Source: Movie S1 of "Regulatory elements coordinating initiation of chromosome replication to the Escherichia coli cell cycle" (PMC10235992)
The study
The authors grow wild-type and mutant E. coli MG1655 in a mother machine-type microfluidic chip that allows rapid medium swaps, image growth and replication forks in single cells, and test which control systems set when chromosome replication starts.

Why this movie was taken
It belongs to the experiments on whether new synthesis of the initiator protein DnaA is needed. The only copy of dnaA is under an IPTG-controlled lac promoter; medium with 1 mM IPTG (maximal induction) is swapped for medium without IPTG, which turns dnaA expression off. Left: SeqA-Venus fluorescence; SeqA binds newly replicated (hemimethylated) DNA behind the replication fork, so foci mark replication forks. Right: phase contrast, apparently of the same channels, each holding a column of cells. Labels give the IPTG concentration (1 mM, later 0 mM). A clock reads 405 min in the last frame; none is visible in the first, and its zero is probably the swap (not stated). Played at 15 frames per second. Medium probably succinate plus amino acids, 30 °C (the default). No scale given.

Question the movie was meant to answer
What happens to the replication foci and to the cells, if anything, before and after dnaA expression is turned off, and when?

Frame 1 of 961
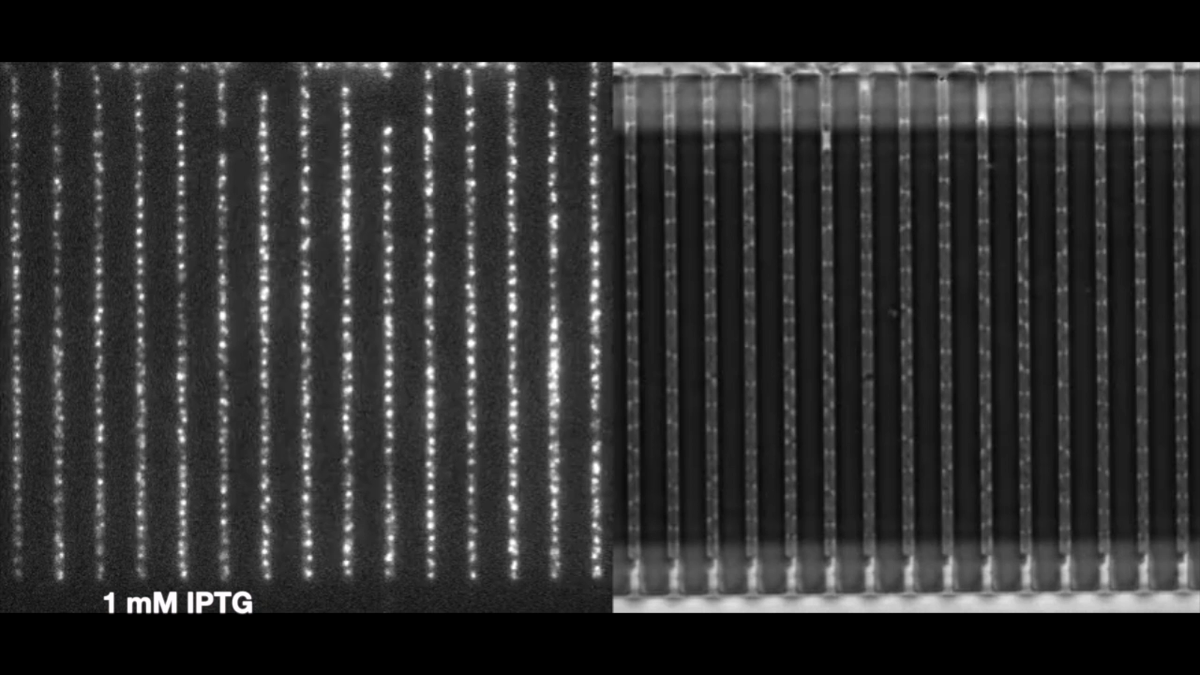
These channels hold columns of growing E. coli, and with dnaA fully induced, nearly all the cells appear to be copying their chromosomes. From other work, DnaA bound to ATP gathers at oriC, opens the duplex and lets helicase be loaded, so that two forks set off toward the terminus. The DNA behind each fork stays hemimethylated until Dam methylase acts, and SeqA binds it in that interval. A SeqA-Venus focus therefore reports active forks, although sister forks lying close together can merge into one spot.

Here foci run almost without a break along every column, some single, some in close pairs or elongated. They differ in brightness from cell to cell, as expected if cells are at different replication stages. Phase contrast shows frequent boundaries between short cells, so division appears to be keeping pace with growth and no obvious filaments are present.

Removing IPTG will ask whether initiation needs fresh DnaA. Existing DnaA should be diluted by growth, while forks already under way need no more of it to finish. If new synthesis is required, foci should disappear only after those rounds end, and cells may then elongate if division is blocked. This single frame gives the induced baseline, not yet the dynamics.

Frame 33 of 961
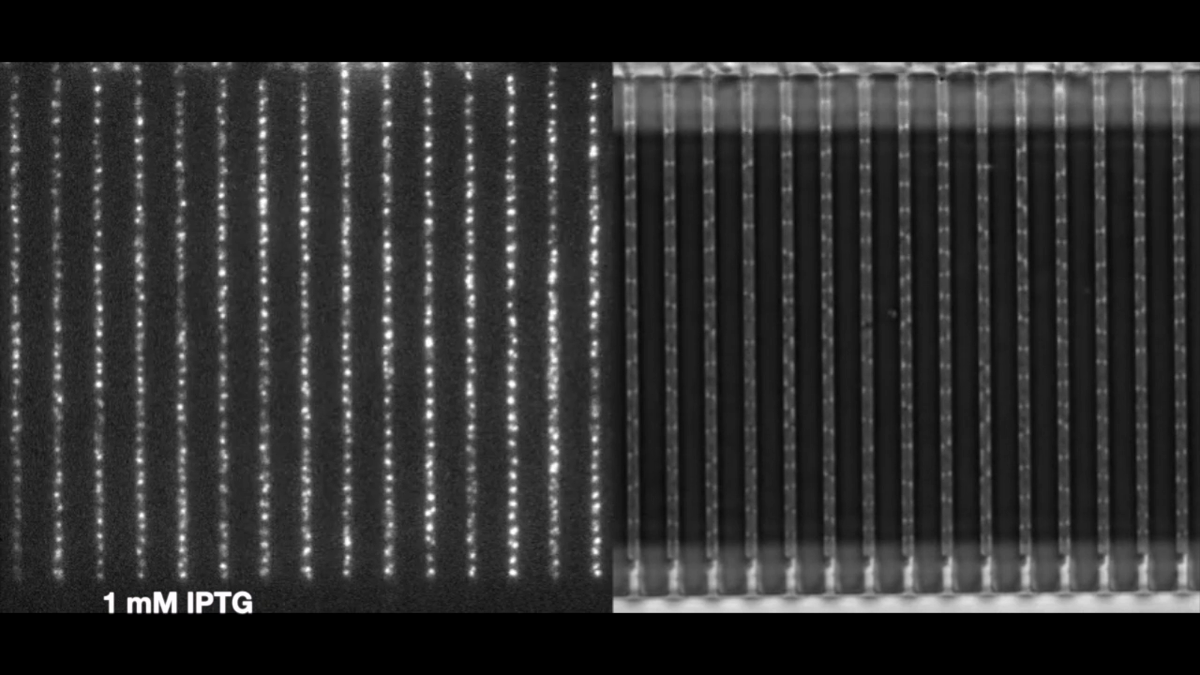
The population is holding a steady replicating state: with dnaA still fully induced, new rounds must be starting about as often as old ones finish. SeqA-Venus foci stay dense along every column, while individual spots brighten, fade and shift between single and paired forms. That turnover fits cells at different replication stages, though focus and cell movement contribute too, and I cannot follow single initiations or terminations here.

Growth continues as well. Stretches near the upper channel ends that lacked foci at the start, in a few columns, are now occupied, probably because growing cells push their neighbours toward the outlet. Phase contrast still shows closely spaced cell boundaries and no obvious filaments, so division appears to keep pace.

One column keeps a stretch of crowded, partly merged foci, now less intense. It may hold cells with extra forks or more SeqA-Venus, but it was there from the start and is not a response to IPTG removal.

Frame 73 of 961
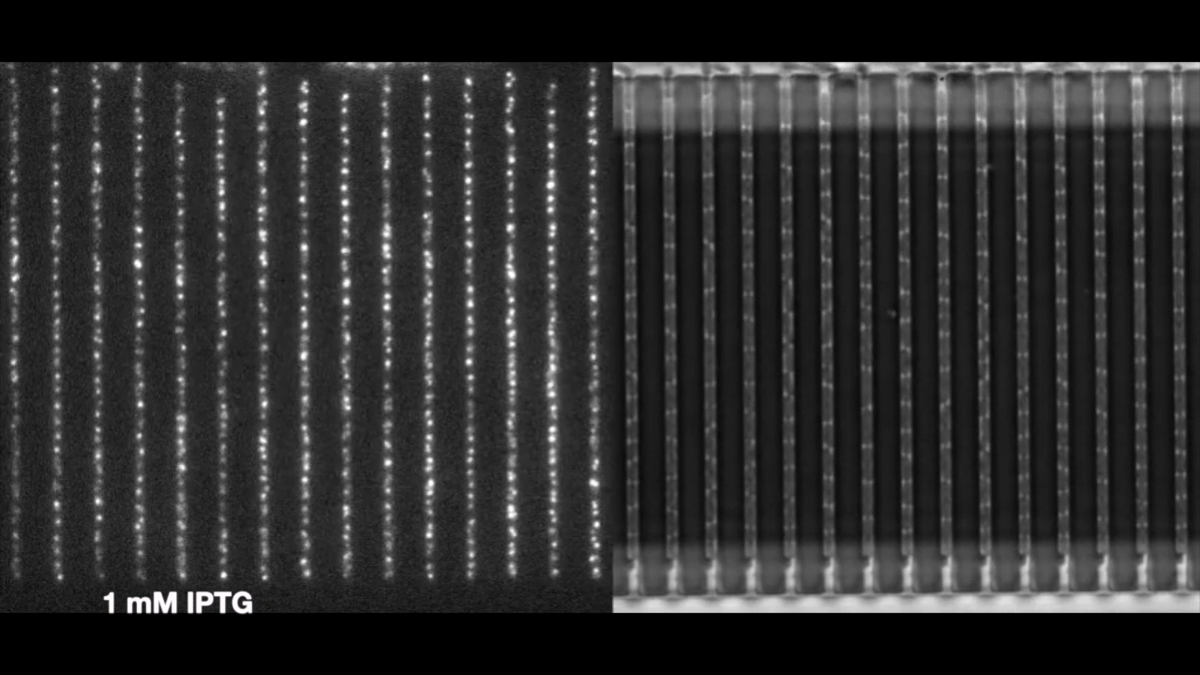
The cells remain in the induced steady state, with initiation still replacing rounds of replication as they finish. SeqA-Venus foci line every column at about the same density as before. Individual spots keep changing in brightness and in single or paired form, with no shared rise or fall across columns. The lack of synchrony matters: each cell seems to be following its own replication cycle, so a later loss of foci in all columns together would stand out as a response to the medium.

The column with crowded, merged foci now shows more evenly spaced, separate spots along much of its length. Its cells may be returning to the usual fork number, or growth may have pushed the unusual cells along. Short focus-free stretches at the upper ends fill and reappear in different columns, probably as end cells are pushed out and replaced, so the filling I noted earlier was not a lasting trend. Cell boundaries in phase contrast remain closely spaced, with no obvious filaments.

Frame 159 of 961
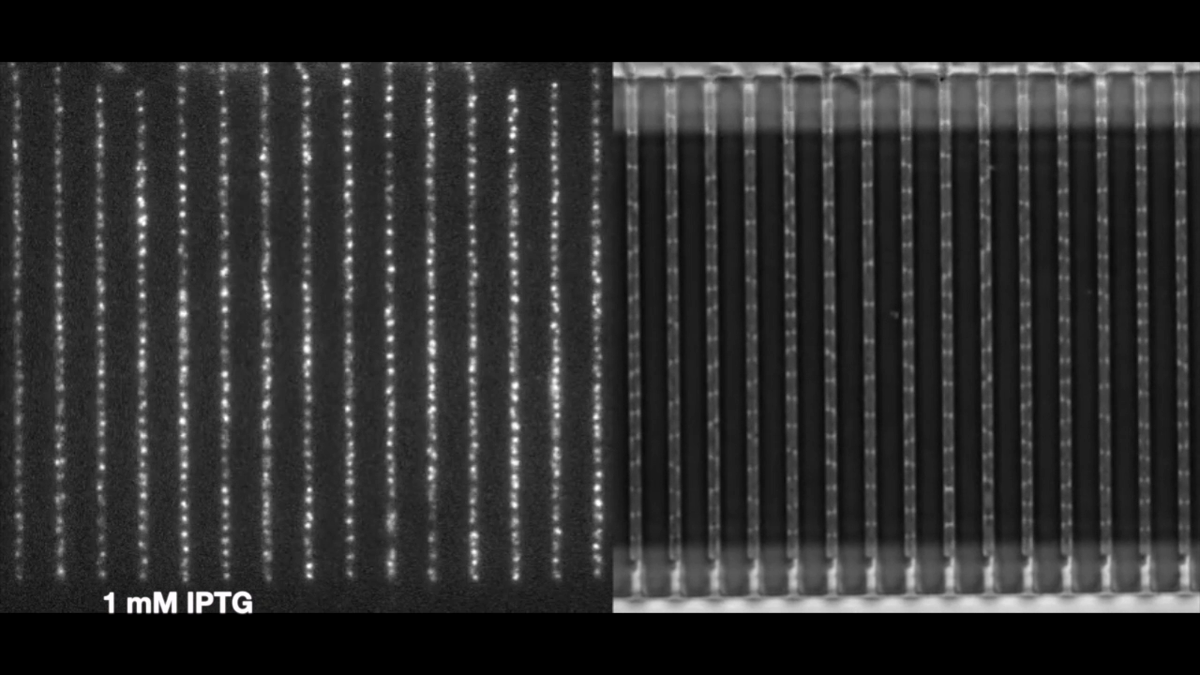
The cells keep growing and replicating in the induced steady state, and one lineage now shows the growth directly. In a column left of centre, a group with brighter, more crowded SeqA-Venus foci sits below dimmer neighbours, and the border between them moves steadily toward the upper end throughout the interval. Cells deeper in the channel are evidently elongating, doubling in roughly 52 min on average, and pushing those above them toward the outlet, which strengthens the account I gave earlier as probable.

The border stays recognisable as it travels, so the brightness difference belongs to the cells rather than to their place in the channel. Neighbours in a column are usually close kin, so they probably share inherited SeqA-Venus levels or a similar replication stage.

One pair of cells is failing on its own. At the closed end of the sixth column from the right, the two deepest cells almost stop elongating and become featureless in phase contrast, while the cells above them grow on. They have probably become sick or died, with IPTG still present.

Across the other columns, foci change individually but keep about the same density, near two per cell, and cell boundaries stay closely spaced. DnaA supply therefore still supports regular initiation.

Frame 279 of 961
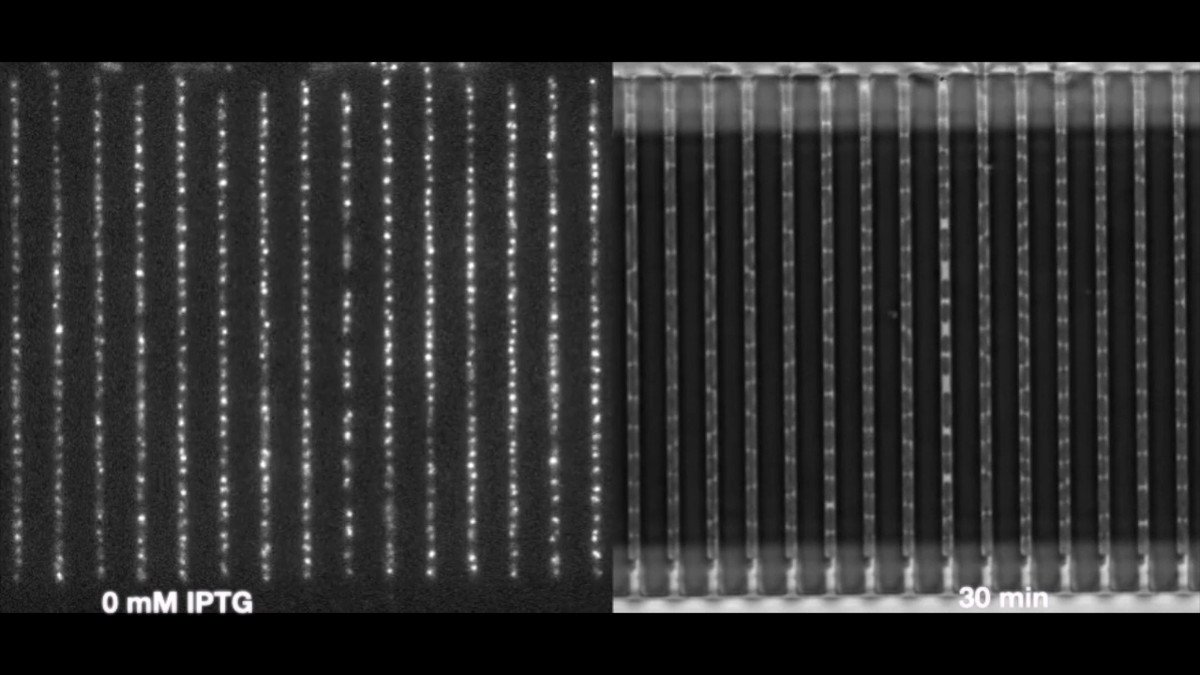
DnaA synthesis has just lost its inducer, but replication has not yet collapsed. The clock starts when the label changes to 0 mM IPTG, and at 30 min SeqA-Venus foci still run along nearly every column. This lag is expected: existing DnaA is only lost gradually through growth, and forks already under way carry on without it. Persisting foci therefore cannot show whether new rounds are still starting. Foci look slightly more separate and single, with fewer crowded clusters, possibly an early sign of fewer overlapping rounds, but similar variation occurred before the swap.

One central column is behaving differently. Its cells have become separated by wide bright spaces in phase contrast, matched by gaps in SeqA-Venus, probably medium between cells that no longer pack tightly. The first spaces appeared deep in the channel before IPTG was removed, then multiplied and moved toward the upper end, so this local fault is not a response to DnaA shutoff. Elsewhere boundaries remain frequent, with no clear filamentation.

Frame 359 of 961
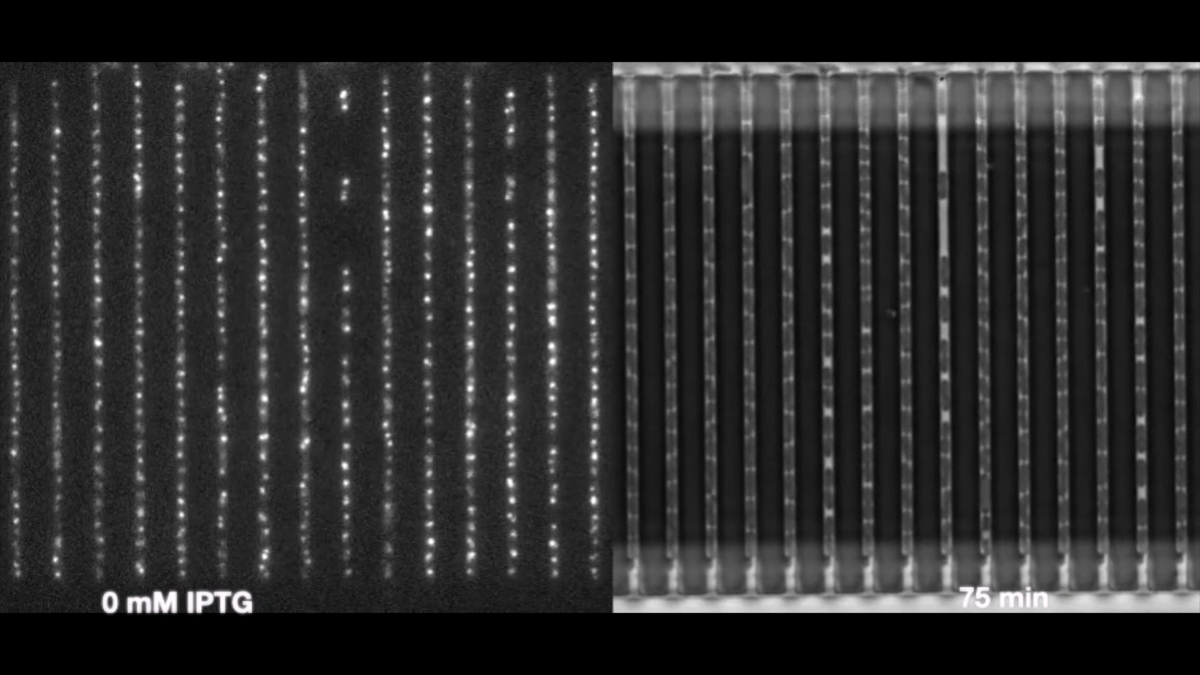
Seventy-five minutes after losing the inducer, the cells are still copying their chromosomes, but with fewer active sites each. SeqA-Venus foci remain along every occupied stretch, yet in columns that stay packed they have thinned by about a fifth, from roughly 2.1 per cell with IPTG to 1.7. The fall is shared by these columns, cell length and doubling time are unchanged, and the brightest foci have not dimmed, so it probably reflects fewer overlapping rounds, although sister forks merging into one spot could add to it. With no new synthesis, growth would have diluted DnaA about 2.5-fold by now. Replication continues even so: isolated cells in the gapped central column still carry one or two foci as they travel toward the outlet. Some forks may predate IPTG removal, but DnaA made earlier is probably still starting new rounds.

The spaces between cells are no longer confined to one column, so "local fault" was too narrow. They have widened there and now appear in several others. Loose packing or medium seeping past the cells could explain this; because it began before the swap, DnaA loss need not be involved. No clear filamentation is visible.

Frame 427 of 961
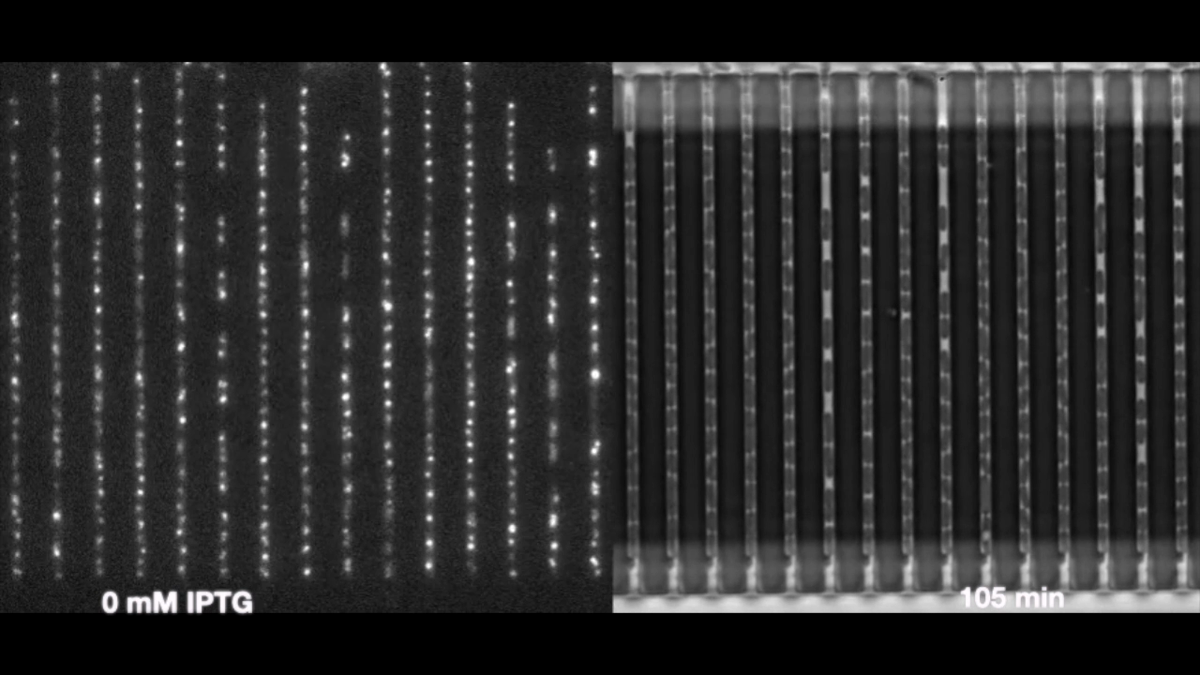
Some cells now appear to be between rounds of replication, though most are still copying DNA at 105 min. In the gapped central column, two neighbouring cells approaching the outlet carry diffuse SeqA-Venus with no sharp focus, and similar hazy cells appear in the gapped column second from the right. Diffuse signal is what SeqA-Venus should give once its clustered hemimethylated sites are gone, because the protein is still present but no longer gathered behind forks. These could be the first cells to finish a round without starting another, as DnaA is diluted. They could equally be in a normal pause before initiation, since hazy stretches also occurred with IPTG, so a shared arrest is not yet established.

Spaces between cells continue to spread and move outward and cause many of the new breaks in the foci, but they are not the whole story. In columns that remain packed the foci have thinned further, to about 1.5 per cell, while the cells keep their length. The average cell is therefore running fewer rounds at once, or spending longer without one. Cells still separate into short units, without clear filaments.

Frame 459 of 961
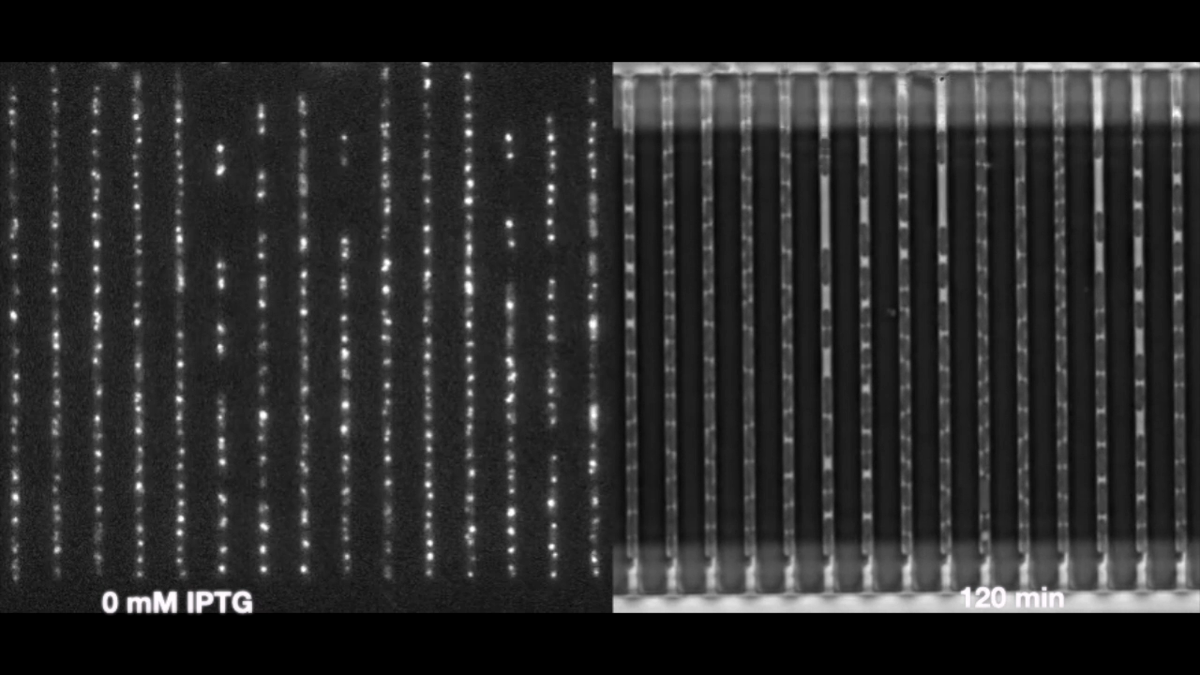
DnaA made before the swap can apparently still start replication: cells are firing new rounds about two hours after induction ended. The two hazy neighbours in the gapped central column, which I suggested might be the first to stop, both regain foci. The lower cell first shows two small, sharp SeqA-Venus spots, and shortly afterwards the upper cell does too. Diffuse signal gathering into foci is what fresh hemimethylated DNA behind new forks should produce, and two spots per cell probably mark initiation at two separated origins. Their haze was therefore most likely a normal gap between rounds. Focus drift is less likely because nearby spots stayed sharp.

Other columns remain rich in foci. Hazy groups persist in a few places, so slower initiation in some cells cannot be excluded, but there is no collective arrest.

Loose packing has now broken up the column just right of the long-gapped left one, and cells continue to leave. Short cells persist, without clear filaments.

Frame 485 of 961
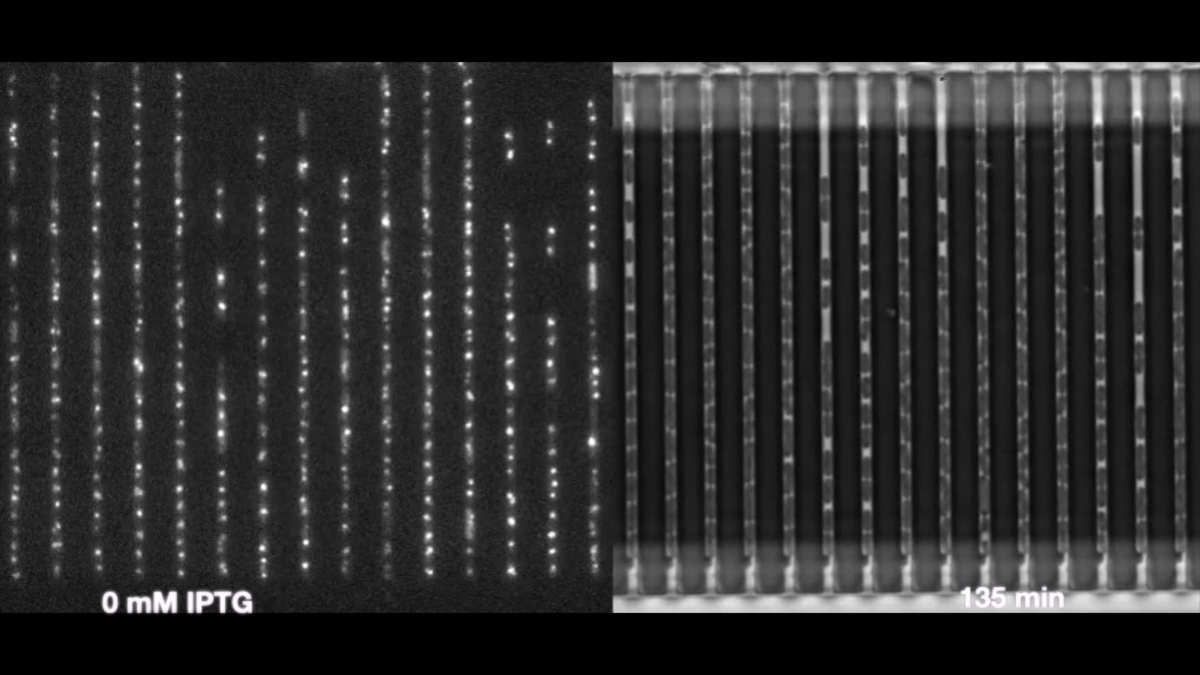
Cells are still starting new rounds just over two hours after losing the inducer, now in more than one lineage. In the gapped column third from the outermost right one, a cell loses its sharp focus, shows an even SeqA-Venus haze for several minutes, then regains small separate foci. This looks like one round ending, SeqA dispersing, and fresh hemimethylated DNA gathering it again as new forks leave the origins. In the rightmost column, hazy cells near the outlet regain foci first, and an unusually bright, diffuse cell deeper down does so later. Recovery at different moments in separate cells argues against a shared focus shift and for each cell keeping its own replication timing.

Other cells become hazy meanwhile, and another bright cell in the rightmost column stays diffuse, so gaps between rounds may be lengthening, but I cannot show that yet. Inherited DnaA evidently still suffices for many cells. They remain short, and gaps widen as cells leave the loosened columns.

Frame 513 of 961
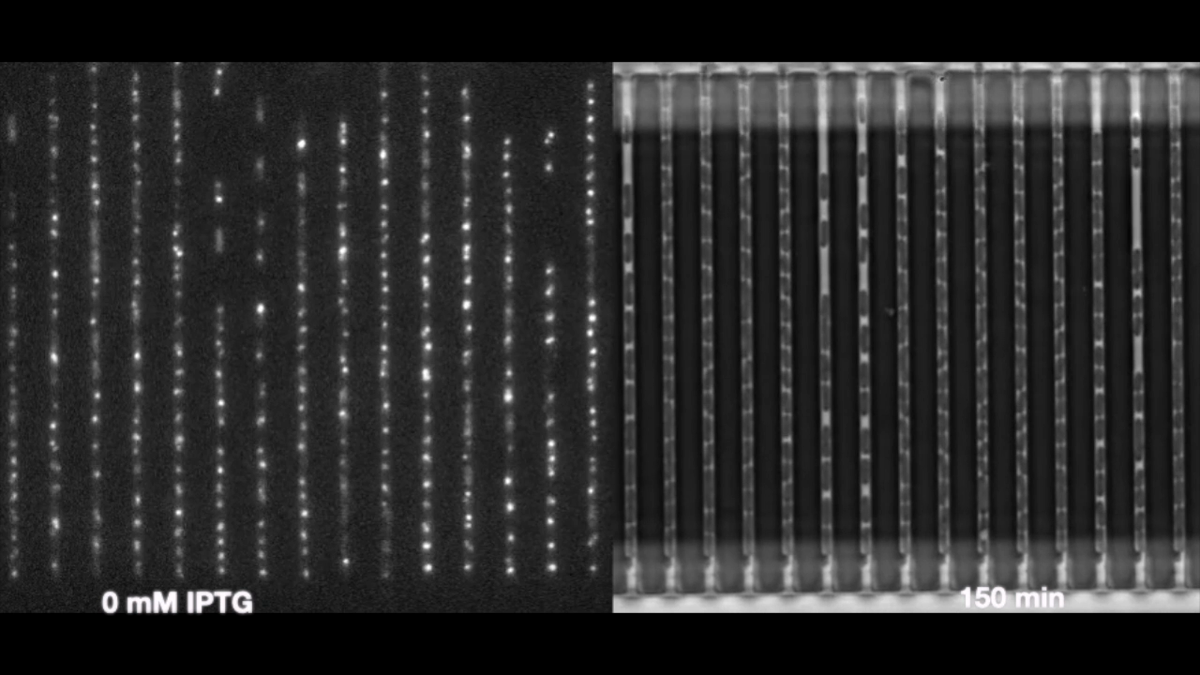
Individual cells are still both starting and leaving replication at 150 min, but more of them now seem to be caught between rounds. In the rightmost column, the bright cell I left as diffuse soon gathers its SeqA-Venus into sharp spots, so it was probably pausing before a delayed start. A hazy stretch in the column seventh from the right also regains small foci.

Others go the opposite way: in the long-gapped left column, the lower of two isolated cells loses its focus and turns evenly hazy, probably as its round ends, while its neighbour above keeps one. Near the outlet in the next column, cells become dim, with weak foci or none, and the eighth column from the right holds a persistent haze. Diluted DnaA lengthening the wait for initiation would fit, though the patchiness shows no common stop.

Gaps are not simply spreading: in the third column from the right, isolated cells exit and packed kin below push up behind them. Cells stay short.

